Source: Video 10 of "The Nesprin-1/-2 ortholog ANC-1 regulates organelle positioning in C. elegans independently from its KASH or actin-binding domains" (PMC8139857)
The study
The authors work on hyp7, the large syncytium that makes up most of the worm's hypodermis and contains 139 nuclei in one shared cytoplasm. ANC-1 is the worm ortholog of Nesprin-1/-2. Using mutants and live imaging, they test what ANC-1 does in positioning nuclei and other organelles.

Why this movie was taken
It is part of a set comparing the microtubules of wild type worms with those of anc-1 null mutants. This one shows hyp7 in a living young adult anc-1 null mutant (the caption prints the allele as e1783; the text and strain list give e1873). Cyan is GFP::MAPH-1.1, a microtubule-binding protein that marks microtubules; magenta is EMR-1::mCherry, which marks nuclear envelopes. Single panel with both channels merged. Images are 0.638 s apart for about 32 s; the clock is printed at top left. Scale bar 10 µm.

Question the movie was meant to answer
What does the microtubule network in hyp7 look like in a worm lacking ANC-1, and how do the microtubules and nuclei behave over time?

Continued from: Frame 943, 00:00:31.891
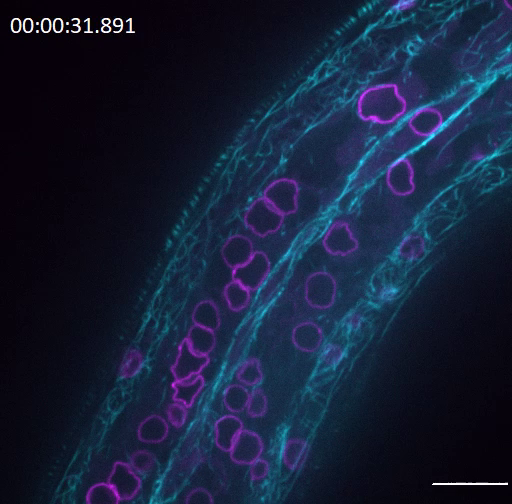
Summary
Hyp7's nuclei and organelles share one cytoplasm and must resist displacement as muscles bend the body. In this anc-1 null worm, nuclei start clumped and pressed together, while long microtubule bundles run along the body.

After near-stillness to 2.6 s, bending stretches the nuclear chain: its upper pair and angular nuclei separate from about 21 to 30 µm by 4.5 s and 33 µm by 12.4 s, and the pair loses contact with the nuclei below. Stretch then becomes shear. Through about 11 s, probable seam nuclei, edge nuclei and peripheral microtubules advance while most clumped nuclei lag or move backward. By 12.4 s the probable seam nucleus and its former neighbour lie about 8.6 µm apart, centre to centre, up from 4–5 µm.

Slip almost stops from 12 to 20 s without recoil. From 20 s bending resumes; as the tissue reverses, so does the slip, fastest near 30 s. It changes sign again by 31.9 s. The chain still spans about 28 µm. Viscous drag on loosely held contents is the best reading; weak elasticity remains possible.

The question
The movie answers partly. Without ANC-1 a microtubule network is still present: long midline bundles, fine meshes toward the edges and short, regularly spaced bundles at the convex edge (0.0, 12.4 and 31.9 s). The long bundles bend but remain continuous. The zones filled by clumped nuclei hold few filaments in this plane, whereas in the wild type companion movie (Video 8) filaments fill the space around rounder, well-spaced nuclei. This fits the published view that loose organelles disrupt the network (PMC8139855), but differing depth could contribute, and a second anc-1 null worm (Video 9) keeps filaments near its nuclei.

Nuclei are clumped, deformed and displaced by several microns relative to seam and edge structures (0.0 to 12.4 s), with incomplete return by 31.9 s. Fine filaments beside the chain move with the edge, not with the nuclei: about 3 µm forward while the nuclei retreat about 2 µm (5.2 to 7.8 s), and back while they advance (24.1 to 29.9 s). Microtubules therefore neither hold these nuclei nor drag them along. Whether those filaments lie in hyp7 or in muscle, which has its own microtubule network (PMC2642796), is unresolved. The apparent jump of nuclei ahead of microtubules at 3.2 s is probably a recording delay between the markers. Wild type nuclei in Video 8 stay in place, but so do the mutant's in Video 9; both worms were still. Attributing the slip to ANC-1 needs wild type movies with matched bending.

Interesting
1. Slip follows tissue movement and reverses with it, but the nuclei do not retrace their paths: the former neighbour, at most 9 µm from the probable seam nucleus, is still about 8 µm away at 31.9 s. Repeated bending might ratchet nuclei into clumps. The incomplete return is clear; the ratchet is a guess. Imposed stretch cycles, with an inert tracer in hyp7, would test it.

2. Touching nuclei mostly stay together through shear, yet their outlines are remade by it. The large nucleus loses its first dent as the body stretches and gains a notch on its opposite side by 5.2 s. Its lower side indents again, and the upper pair wrinkles, as the chain shortens after 24 s. Softened envelopes, or pressure from unlabelled organelles, could explain this; rolling nuclei are another possibility. The shape changes are clear; the cause is not. Imaging ER, lipid droplets and lamin in volume, with unc-84 mutants for comparison, would separate these.

3. Short bundles at the convex edge repeat roughly every micron. They are probably the circumferential epidermal microtubules known to co-align with cuticle annuli (PMC4608005). If so, this ordered array survives without ANC-1, and similar short bundles appear in the wild type movie. Co-imaging a cuticle collagen in z-stacks, with and without ANC-1, would test this.

